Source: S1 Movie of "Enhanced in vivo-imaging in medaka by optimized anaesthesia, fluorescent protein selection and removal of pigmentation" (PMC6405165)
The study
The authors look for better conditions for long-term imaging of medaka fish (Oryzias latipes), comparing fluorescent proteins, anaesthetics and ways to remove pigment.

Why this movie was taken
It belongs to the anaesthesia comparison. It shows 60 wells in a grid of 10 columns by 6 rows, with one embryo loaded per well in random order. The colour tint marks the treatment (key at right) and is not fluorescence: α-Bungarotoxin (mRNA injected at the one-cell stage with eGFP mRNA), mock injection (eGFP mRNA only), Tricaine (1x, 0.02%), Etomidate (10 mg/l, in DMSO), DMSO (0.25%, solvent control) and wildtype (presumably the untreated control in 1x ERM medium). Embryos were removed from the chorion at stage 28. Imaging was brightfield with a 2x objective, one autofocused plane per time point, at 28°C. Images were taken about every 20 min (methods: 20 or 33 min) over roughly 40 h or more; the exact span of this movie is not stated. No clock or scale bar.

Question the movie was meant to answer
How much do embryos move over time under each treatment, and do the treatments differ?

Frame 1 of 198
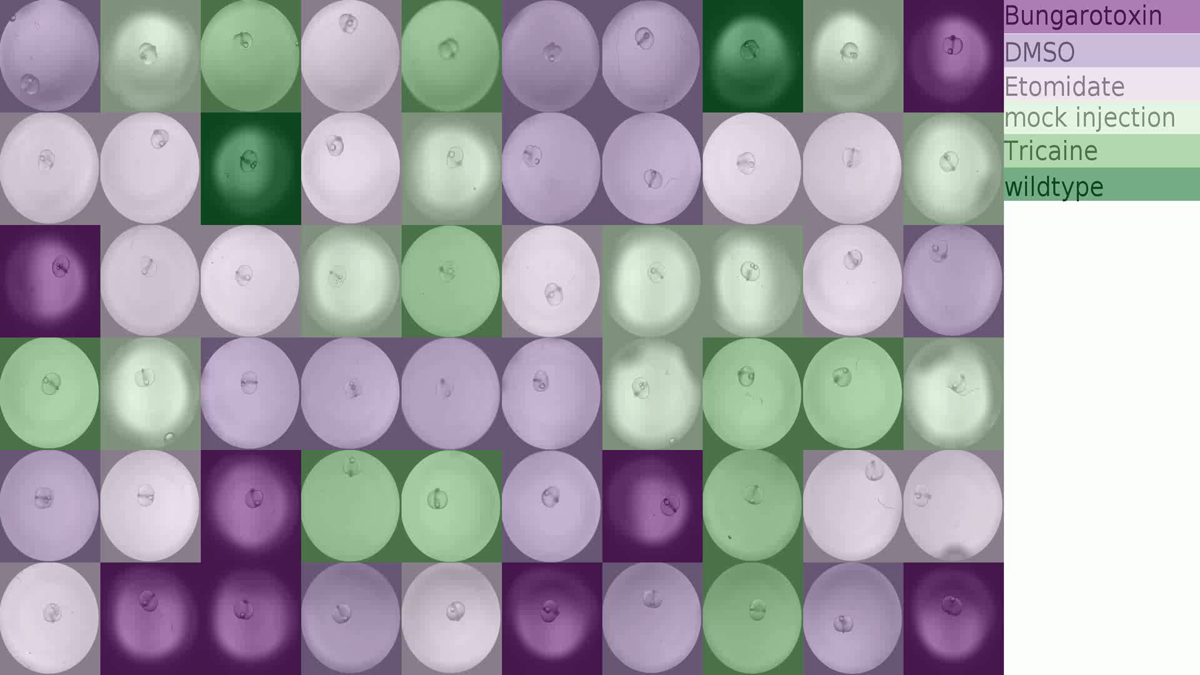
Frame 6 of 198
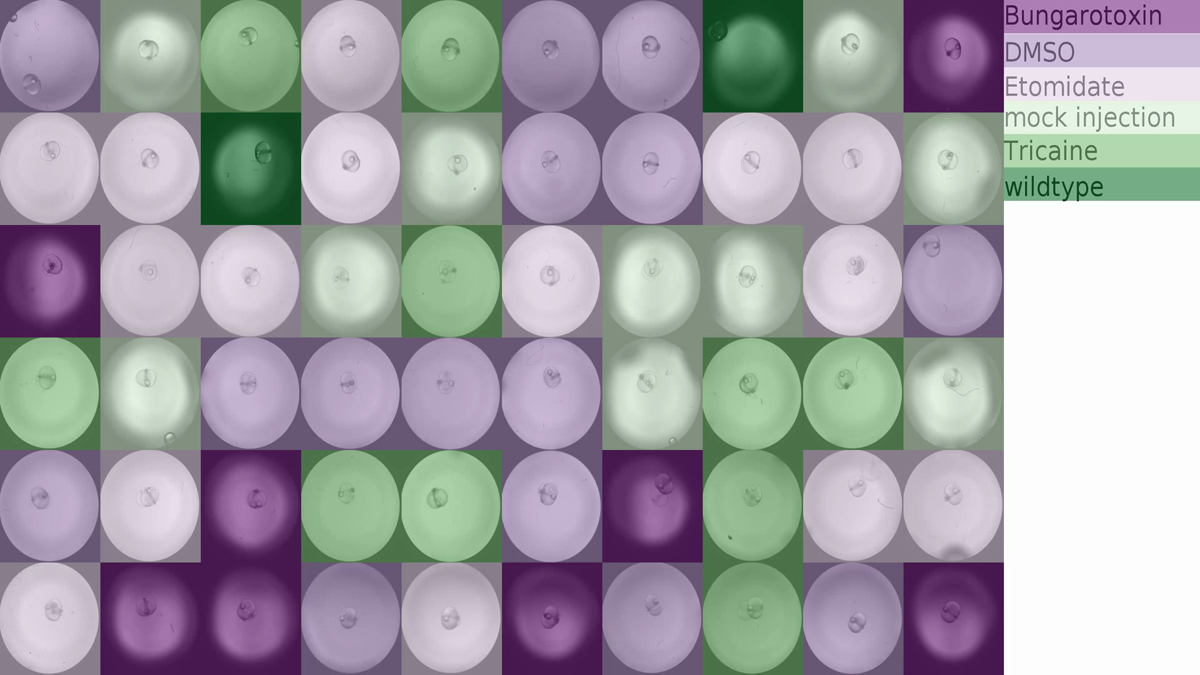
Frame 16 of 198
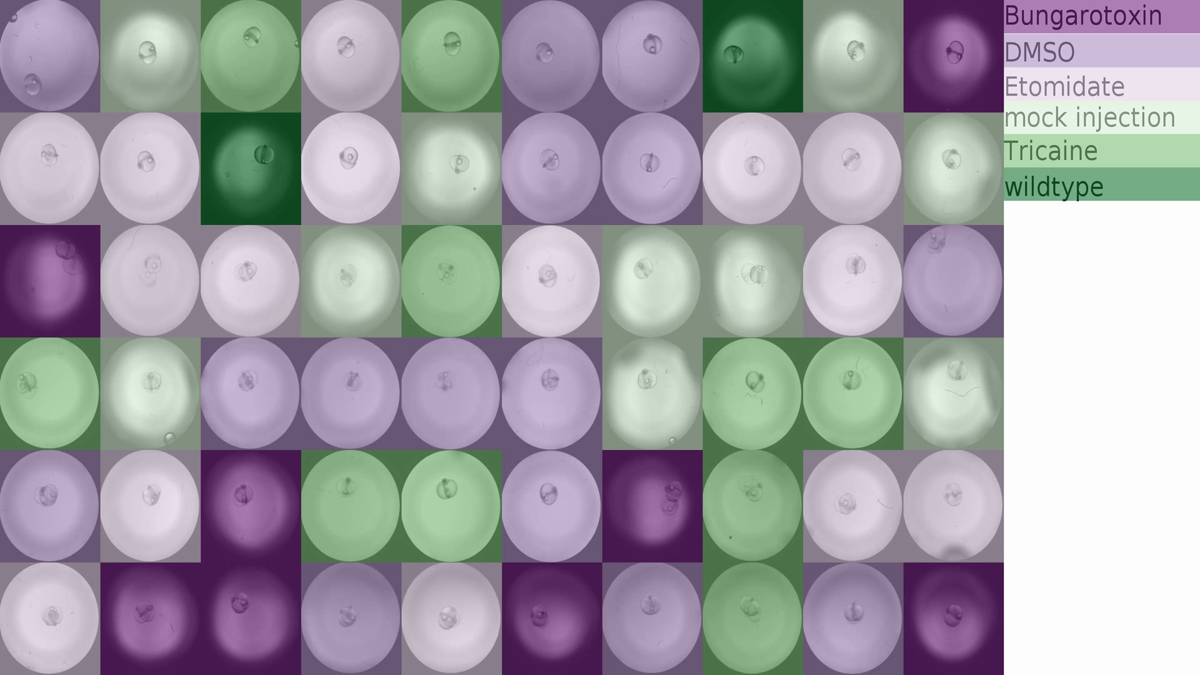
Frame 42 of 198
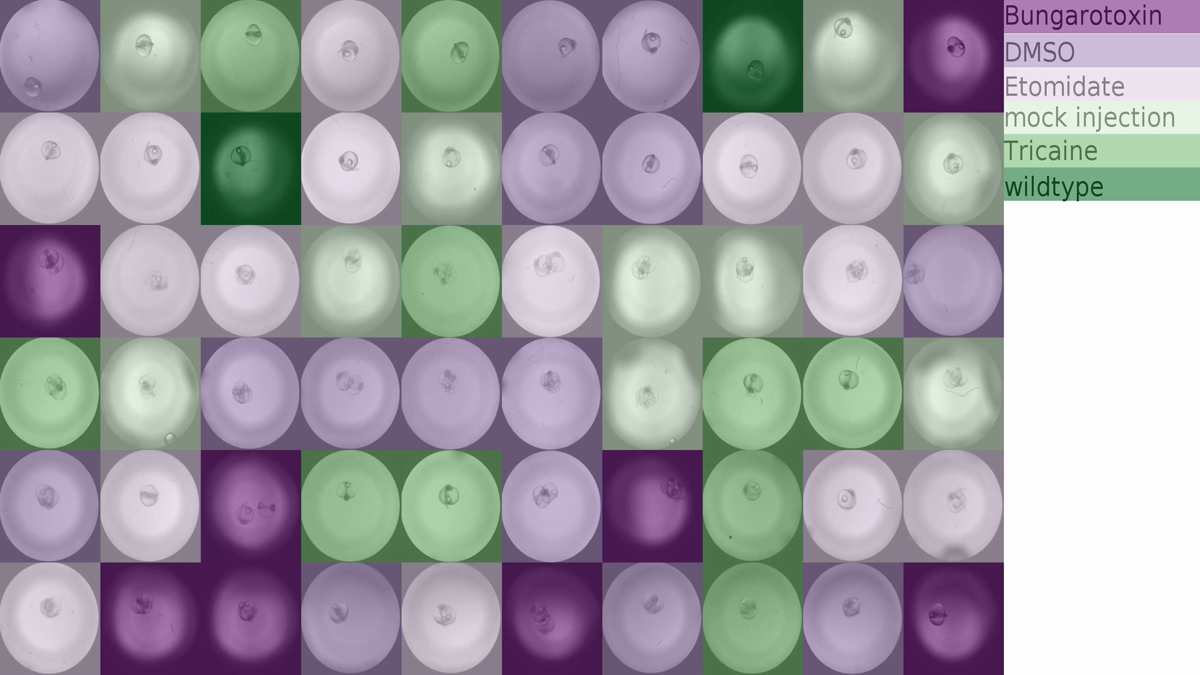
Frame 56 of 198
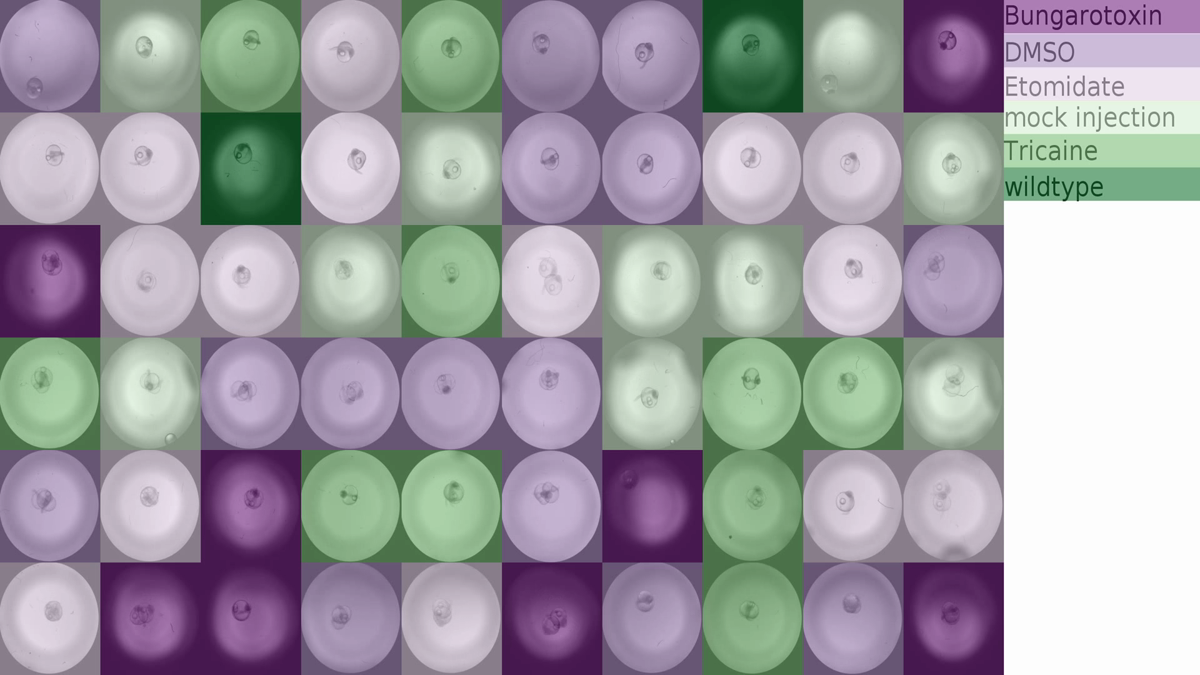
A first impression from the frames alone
Bungarotoxin embryos roll as far as others early on, then stop one at a time. Seen: one embryo crosses most of its well and others roll to the wall before frame 81. All hold their places from about 106, and the last turns on the spot until about 130. Known: the toxin blocks muscle acetylcholine receptors, and in zebrafish the injected mRNA blocks even the first twitches [PMC4526548]. Medaka yolk surface and periderm contract rhythmically up to mid-somitogenesis [PMC10336567]. Inference: the early rolling may be a muscle-independent movement lasting later than described and ending at a different time in each embryo. Gradual toxin build-up remains possible.

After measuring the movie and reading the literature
Paralysed medaka embryos still roll, then stop
In one movie, all eight medaka embryos carrying a muscle-paralysing toxin rolled early on about as much as controls and then went still one by one, and eight of ten embryos in another anaesthetic also went quiet, somewhat earlier, so the early rolling may not be powered by muscle, though the cause was not tested.

The cause of this movement was not tested: images 20-33 minutes apart cannot show a contraction or a twitch, and one test came out against a single shared stopping clock.

Seen: embryos given α-bungarotoxin mRNA should be unable to use muscle, yet 8 of 8 roll at first. I measured how much each well changed between time points, removing duplicate frames. Over frames 2-55 the median index was 0.73 for toxin, 0.59 for mock, 0.67 for DMSO and 0.63 for Tricaine. All eight toxin embryos then stop, at frames 55, 66, 69, 69, 80, 84, 105 and 136, and their index is 0.02 over frames 116-181 against 0.86 for mock. The exact times shift with the threshold. Two turn on the spot before stopping.

Tricaine is an informative comparison because it acts on another target and involves no toxin build-up. Nine of ten Tricaine wells move early, eight go quiet at frames 48-68, and six of those eight move again; two never pause. Similar pauses occur in 0 of 10 mock, 0 of 2 wildtype, 1 of 15 DMSO and 1 of 15 Etomidate wells. This suggests an early movement that neither drug blocks, followed by muscle movement. However, Tricaine wells stop earlier than toxin wells (p=0.006), so the two groups do not share one stopping time. A delay in injected embryos, or residual muscle activity while toxin builds up, could explain this.

Inferred: a suitable movement is known. Medaka yolk surface and periderm contract between gastrulation and mid-somitogenesis, before trunk twitching. I favour this at about 55%. Passive rolling remains possible. A shared jolt is unlikely, since directions do not agree between wells, though some tracks were poor. The tail emerges as the embryo stops clearly in only 2 of 8 toxin embryos; three show some tail earlier and one shows none. Tail release is therefore not a reliable stopping mark.

The claim that the movement lasts later than described is not established. Embryos at the start lack a free tail or clearly dark eyes, the Methods align two plates to the higher starting stage, 28, and the supplement gives stage 31 at the end. I infer an earlier start than stage 28, but the text says stage 28 and I could not stage embryos properly.

The source paper plots the mean decline in Fig 4B while calling the block complete. The nearest paper opened, PMC10336567, describes the two movement types. What is left as new is the embryo-by-embryo stop in 8 toxin embryos and the pause in 8 of 10 Tricaine embryos, in one movie.

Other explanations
1. Gradual toxin build-up, with early residual muscle movement (the first reader's alternative): about 22%. For: toxin embryos stop at different times and later than Tricaine embryos. Against: mRNA was given at the 1-cell stage; in zebrafish it blocked even the first twitches; 8/10 Tricaine wells pause without toxin.
2. Passive rolling of a smooth ball, later steadied by the tail or by shape: about 18%. For: r6c2 and r5c7 stop as the tail emerges. Against: no common direction between wells; r5c3 keeps turning with a stub out. Separate convection in each well is not excluded.
3. Other muscle movement escaping both drugs early: about 4%.
4. Display artefact: about 1%. Duplicates and blends affect all wells alike, and the same wells later read near 0.

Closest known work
Nearest: PMC10336567 (opened). It states that medaka yolk surface and periderm contract between gastrulation and mid-somitogenesis and are blocked by n-heptanol, and that muscle twitching comes later and is blocked by bungarotoxin or tricaine. Same: two movement types in sequence. Left as new: rolling counted in 8/8 bungarotoxin embryos with separate stop times, and a pause in 8/10 Tricaine embryos. The primary papers it cites (Fluck 1983; Rembold & Wittbrodt 2004) were not found and not opened.
PMC4526548 (opened): in zebrafish, bungarotoxin mRNA blocks the first twitches; residual rolling occurs during cleavage and epiboly (0.5-5.5 hpf). Differs in species and in ending much earlier.
PMC6405165 (source, opened): plots the mean decline without explaining it in the passages read.
PMC11405765 and PMC5465322 (keyword reads): nothing matching.

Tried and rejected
The brightest-texture tracker locked onto the well edge in r6c2, r6c3 and r6c10, so group statistics use the difference index. The direction test still uses those tracks, which weakens it. The linear-blend test did not separate clean from blended frames. The eye-darkness clock gave no output, so staging is by eye only. Tail release as a common stopping point was not borne out (clear in 2 of 8). Simultaneous stopping of toxin and Tricaine embryos was tested and came out against (p=0.006). Common plate motion was tested and not found.

